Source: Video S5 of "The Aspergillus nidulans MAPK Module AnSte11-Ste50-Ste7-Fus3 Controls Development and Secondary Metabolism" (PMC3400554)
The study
The authors identify the A. nidulans counterparts of the yeast mating-pathway kinases (AnSte11, AnSte7, AnFus3) and the adaptor AnSte50, and examine their interactions, their locations in the cell and their roles in development.

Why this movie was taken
It is one of several time-lapse movies following pairs of module proteins in living hyphae. The strain expresses AnSte11 (SteC, MAP3K) and AnSte7 (MkkB, MAP2K), each fused to one half of EYFP (bimolecular fluorescence complementation), so fluorescence appears where the two proteins have come together. The paper calls this signal yellow; it looks green in these frames. Red is mRFP::Histone2A, marking nuclei. Single panel, both channels merged, single focal plane, spinning disc confocal, so objects can go out of focus. Frames are 2 min apart; the printed clock runs from 26 to 54 min of a 54 min recording (15 frames). Printed scale bar 1 µm. The hyphal tip is not labelled.

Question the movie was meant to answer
Where in the hypha is the AnSte11-AnSte7 signal, and does its position change over time relative to the nuclei and the cell border?

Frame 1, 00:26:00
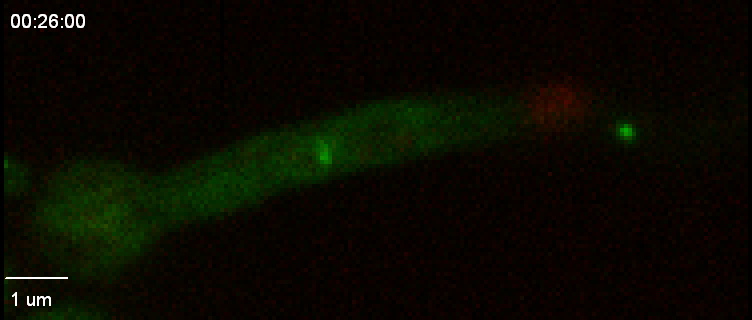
The system is a hypha of *A. nidulans*, a tube of cytoplasm shared by several nuclei, carrying a three-kinase relay. By analogy with the yeast mating pathway, AnSte11 (MAP3K) phosphorylates AnSte7 (MAP2K), which phosphorylates AnFus3, with AnSte50 as adaptor; AnFus3 can then act on nuclear regulators of development. The question here is where the upper two kinases meet and whether their complex travels to the nuclei or the cell border. Assembled split EYFP is close to irreversible and its halves can also self-assemble (PMC4100113), so the signal marks where joined pairs are now, not whether they are active or where they first met, and some diffuse signal could be background.

At 26 min most AnSte11-AnSte7 signal is spread through the cytoplasm, from the swollen end, probably the germinated spore, along the tube. Two compact foci stand out: one within the tube, slightly elongated across it, and a brighter one just beyond the histone-marked nucleus, clearly separate from it. They could be complexes gathered on vesicles or another membrane, or protein aggregates. Weak histone signal in the swollen end may be an out-of-focus nucleus. The clear nucleus is not enriched in complex, but the cytoplasm also dims there, probably leaving the focal plane, so exclusion is unproven. By the printed bar the hypha is only about 1 µm wide, which is narrow, so distances may be underestimates.

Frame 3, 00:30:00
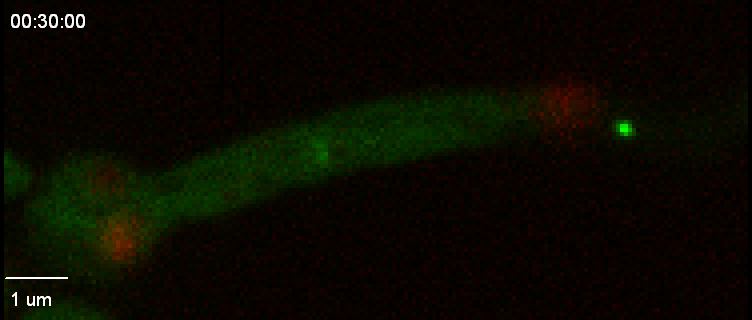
Most joined AnSte11-AnSte7 remains dispersed in the cytoplasm, and over these four minutes it shows no visible redistribution toward the nuclei or the cell border. Both foci hold their places at all three time points. Endosome-borne cargo in *A. nidulans* can run about 4 µm at 1.7 µm per second (PMC9882315), so freely transported vesicles are now less likely than anchored or paused complexes or large, slow aggregates. The focus beyond the nucleus brightens while the one within the tube fades, but small focal shifts could do both, so this is not evidence of complexes assembling or dispersing. The inner focus lies across the tube, so a septal site is possible but speculative.

In the swollen end, the histone signal goes from a diffuse haze to one elongated patch at 28 min, then to two bodies about 0.9 µm apart at 30 min, one compact and one weaker. Two existing nuclei drifting into the focal plane is the simplest reading, since the pair differ in sharpness and brightness and no condensed chromatin precedes them. Chromosomes in this fungus separate within minutes (PMC4492595), so two-minute sampling cannot exclude a division. The nucleus near the bright focus shifts only slightly, and the two stay separate.

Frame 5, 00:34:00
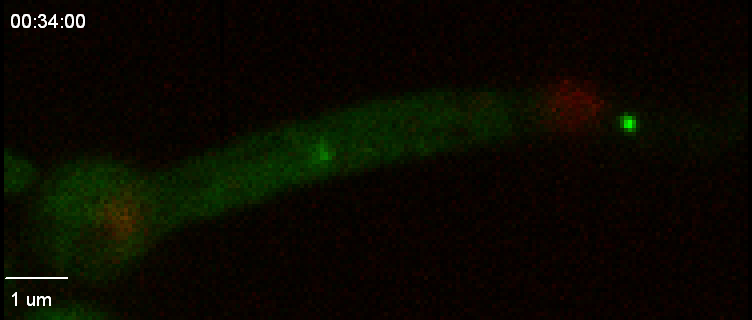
The AnSte11-AnSte7 complex still shows no net movement toward the nuclei or cell border: most stays dispersed in the cytoplasm, and both foci persist. The inner focus, which had faded, is brighter and more compact at 32 and 34 min in the same place, so its earlier dimming was probably focal drift rather than disassembly. At 32 min a faint band runs from it across the tube, modestly strengthening the septal idea, though no septum marker confirms it. The outer focus and neighbouring nucleus each shift only about 0.1 µm by the printed scale and remain separate; a tether between them is possible but unproven.

In the swollen end, the compact nucleus moves inward from the edge and its histone signal weakens, while its faint neighbour fades from view. Nuclear movement or rotation, with focal drift, could explain this; no division is visible. Histone signal overlapping complex there does not show nuclear entry, because cytoplasm above or below the nucleus can contribute.

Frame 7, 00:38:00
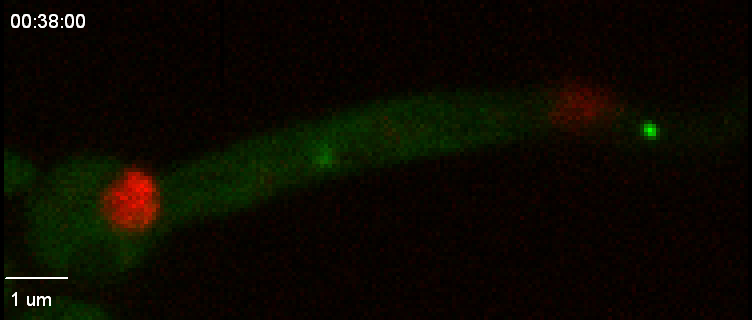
The outer AnSte11-AnSte7 focus now moves on its own: between 34 and 36 min it shifts about 0.2 µm toward the neighbouring nucleus, nearly reaching its edge, then by 38 min it lies about 0.5 µm farther out, while the nucleus drifts only about 0.1 µm. This weakens my earlier ideas of fixed anchoring and of a tight tether to the nucleus. A slow or intermittently carried particle fits better, but two-minute sampling would miss faster trips. The inner focus stays put, so the two foci may differ in nature.

In the swollen end, the nucleus moves toward the neck of the tube and its histone signal becomes strong and sharp, probably as it enters the focal plane. It shows neither compaction nor separation to suggest mitosis. As it sharpens, the complex signal within its outline falls to about half that of the surrounding cytoplasm, so the dispersed pool is mainly kept out of this nucleus; the remainder may be cytoplasm above and below it or a small nuclear fraction. In other work, GFP-tagged AnSte11 and AnSte7 were likewise cytoplasmic without nuclear enrichment (PMC6224500). No accumulation appears at the cell border.

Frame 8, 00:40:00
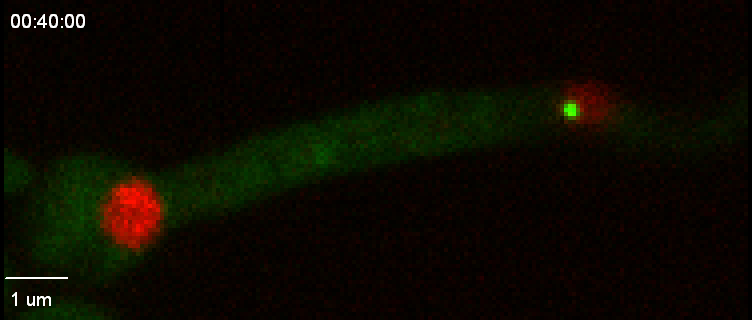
The bright AnSte11-AnSte7 focus appears to pass the distal nucleus and now lies over its spore-facing part, just within the histone outline. It is about 1.3 µm by the printed scale from its 38 min position, more than the nucleus's own length, while the nucleus shifts only about 0.1 µm. If this is the same particle, and not a second one entering focus, a fixed anchor is excluded and carriage on microtubules or by cytoplasmic flow is more likely; a fast run followed by a pause would look the same at this sampling. The complex could be docked at the nuclear envelope, or lying above or below the nucleus; entry is not shown.

The inner focus fades to a diffuse patch in nearly the same place, which focal drift could explain. In the spore end, the nucleus is rounder and near its sharpest, with no sign of mitosis, and it now forms a clear gap in the complex signal, which drops to roughly a third of the level in the cytoplasm around it. That strengthens the case that the dispersed pool is largely excluded from this nucleus. The pool has not relocated: only the focus moved.

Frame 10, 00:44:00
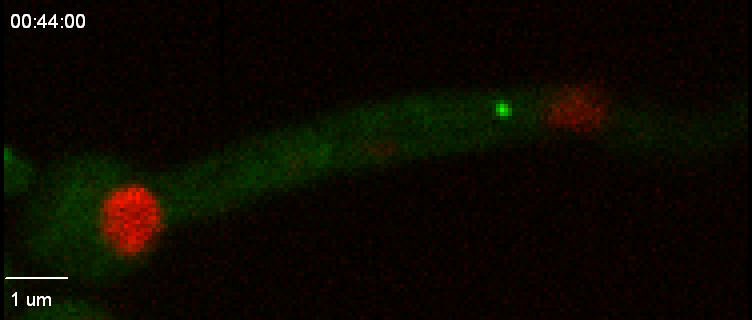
The bright AnSte11-AnSte7 focus leaves the distal nucleus by way of the cell border and carries on toward the spore. Between 40 and 42 min it moves about 0.2 µm, mostly across the tube, and lies where the nuclear edge meets the cell border, within 0.1 µm of the margin of the cytoplasm. By 44 min it is about 1.2 µm farther along the tube and about 0.3 µm in from that border, with cytoplasm between it and the nucleus. Contact with both was therefore brief, which weakens stable docking at the envelope or the membrane and offers no sign that the focus delivers complex into the nucleus. A single plane cannot tell membrane attachment from a particle simply lying close to it. Small displacement followed by a long step fits intermittent carriage, perhaps dynein on microtubules.

The distal nucleus shifts slightly outward by 42 min and about 0.3 µm spore-ward by 44 min. The focus travels much farther, so uniform cytoplasmic flow alone is unlikely.

The inner focus remains a faint patch in place. The spore-end nucleus only jitters, without mitotic change, and complex stays low within it. The dispersed pool does not gather at the cell border.

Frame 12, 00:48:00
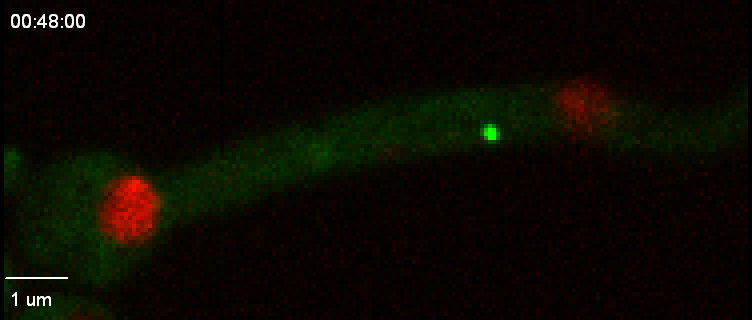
The AnSte11-AnSte7 focus has stopped its long run toward the spore and now crosses the tube. By the printed scale it moves about 0.3 µm obliquely by 46 min, reaching mid-tube, then about 0.2 µm almost straight across by 48 min, ending less than 0.2 µm from the cell border opposite the one it lay against at 42 min. Its path since the nucleus is thus a zigzag from one side of the hypha to the other. A long step followed by slow sideways movement fits a particle that has paused or let go of its track; capture by another microtubule bundle or contact with the cortex is possible, but one frame near the border does not show docking. Its brightening could be better focus rather than added complex.

The distal nucleus moves about 0.1 µm away from the spore, partly reversing its earlier shift, so that shift now looks more like local jitter than sustained flow.

The spore-end nucleus changes outline and histone evenness, probably by rotation or focal drift, without mitotic separation, and still excludes most complex. The dispersed pool and faint inner patch remain in place, and the main pool does not collect at the border.

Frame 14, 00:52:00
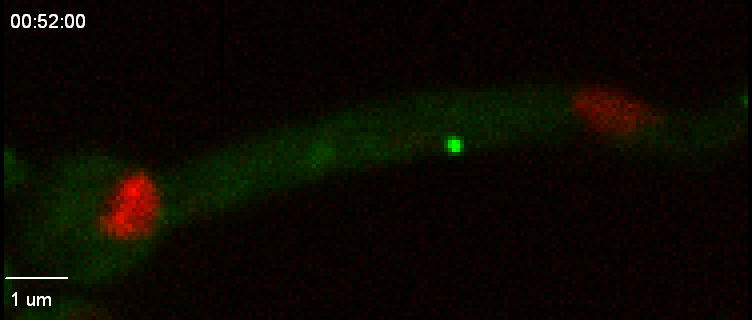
The AnSte11-AnSte7 focus resumes its spore-ward travel, now close beside the cell border. It moves about 0.2 µm obliquely by 50 min, then 0.4 µm mostly along the tube by 52 min, staying about 0.1 µm from the margin, so my earlier "stop" was only a slowing. Keeping near the edge as the hypha curves fits a microtubule track near the cortex or loose cortical contact. It is not fixed there, and the dispersed pool still shows no border enrichment. At 52 min another bright focus shows in the tube beyond the distal nucleus, just at the edge of view. This hypha therefore carries more than one bright particle outside the inner site, so following one particle past the nucleus at 38 to 40 min is an inference.

The distal nucleus shifts slightly spore-ward, then moves about 0.6 µm the other way and lengthens along the tube. Because focus and nucleus separate, shared flow or a tether is unlikely; motor pulling could stretch the nucleus, though rotation is possible. Its brief histone brightening at 50 min is probably focal, with no separating chromatin.

The inner patch sharpens slightly in place. The spore-end nucleus turns angular and notched, perhaps where its histone-poor nucleolus lies, and complex stays low within it.

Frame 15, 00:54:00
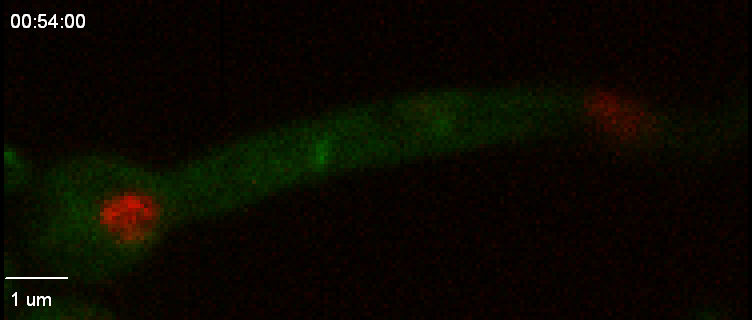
The optical section through the hypha probably shifts, so the loss of the mobile AnSte11-AnSte7 focus from the cell border need not mean that it moved away. In the same two minutes both nuclei dim, cytoplasm beyond the distal nucleus dims, and the inner focus sharpens, as at 26 min. Whether border contact has ended is therefore unknown. A dim patch about 0.4 µm away, deeper in the tube, barely exceeds the cytoplasm's own unevenness; it could be the same particle out of focus, but the identity is weak. Dissociation is less likely, since assembled split EYFP is generally stable. The faint signal in the histone channel beside it is too small and weak to call a nucleus.

The inner focus appears where it has been since 26 min, again elongated across the tube. That supports a fixed structure, possibly a septum, where a related pair, AnSte11 with the scaffold HamE, has been seen (PMC6224500).

The spore-end nucleus shifts about 0.1 µm and looks smaller, with uneven histone but no mitotic separation; rotation or focal change would suffice. The distal nucleus moves little.

Over these 28 minutes, the main pool stays cytoplasmic, low in the clear spore-end nucleus and not gathered at the border; one bright focus, if a single particle, passes a nucleus and visits both borders. Whether any focus signals remains untested here.

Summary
In this hypha, joined AnSte11-AnSte7, the upper two kinases of a relay thought to lead through AnFus3 to nuclear regulators, forms a dispersed cytoplasmic pool and foci with different behaviour. The pool fills the probable spore and the tube from 26 to 54 min without net relocation, and is clearly lower inside the spore-end nucleus once that is in focus. One focus, elongated across the tube, keeps its place throughout, fading and sharpening with focal drift. A brighter one stays near the far side of the distal nucleus until 38 min, overlaps its spore-facing part at 40 min, lies at the nuclear edge and cell border at 42 min, moves on by 44 min, crosses the tube and travels beside the opposite border from 48 to 52 min. It is lost at 54 min, probably because the focal plane shifts. Intermittent motor-driven carriage is a likely explanation, assuming it is one particle; another bright focus at the field edge at 52 min makes that less certain. No division is clearly seen. Split EYFP shows where joined pairs are, not whether they signal.

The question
The movie answers partly. Most AnSte11-AnSte7 signal is cytoplasmic, and its distribution does not visibly change relative to the nuclei or cell border (26, 34, 40, 48 and 54 min). At 40 and 48 min the clear spore-end nucleus holds roughly a third to a half of the signal of the surrounding cytoplasm, so most complex is kept out, though a weak nuclear fraction is possible. One focus does change position: beyond the distal nucleus at 34 min, over it at 40 min, at the nuclear edge and border at 42 min, and near the opposite border at 48 to 52 min. Contact with the nucleus and the first border is brief; the end of the second contact is not seen. A single plane cannot separate docking from overlap, two-minute sampling leaves the particle's identity inferred, and one hypha cannot show how typical this is: in another movie of the same pair, a hyphal tip carries signal along its border. Distances rest on the printed bar, which makes nuclei here about half the size of those in two sister movies, so they may be roughly twofold too small.

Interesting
1. The mobile focus makes long and short steps toward the probable spore, passing a nucleus and zigzagging between the two borders (38 to 52 min). This could be dynein-driven carriage on an endosome, with changes of track or brief membrane contact, or an aggregate moved by cytoplasmic flow. Movement from 40 min is fairly certain; the passage past the nucleus depends on identity, and the mechanism is unknown. Image in three dimensions every second with endosome and membrane markers, then depolymerise microtubules or inactivate dynein.

2. The stationary focus recurs at one site, lying across the tube (26 and 54 min), with a faint band across the tube at 32 min. It could be complex held at a septum or septal pore, where AnSte11 has been seen with the scaffold HamE (PMC6224500), or an immobile aggregate. Fixed position is well supported; septal identity is a guess. Stain septa with calcofluor, and check for similar foci with non-interacting split-EYFP controls.

3. The distal nucleus moves away from the spore and lengthens along the tube by 52 min, remaining elongated at 54 min, while the focus travels the opposite way. Motors may be pulling it; rotation is possible. Confidence is low to moderate. Image nuclear envelope and microtubules in three dimensions, with and without dynein.

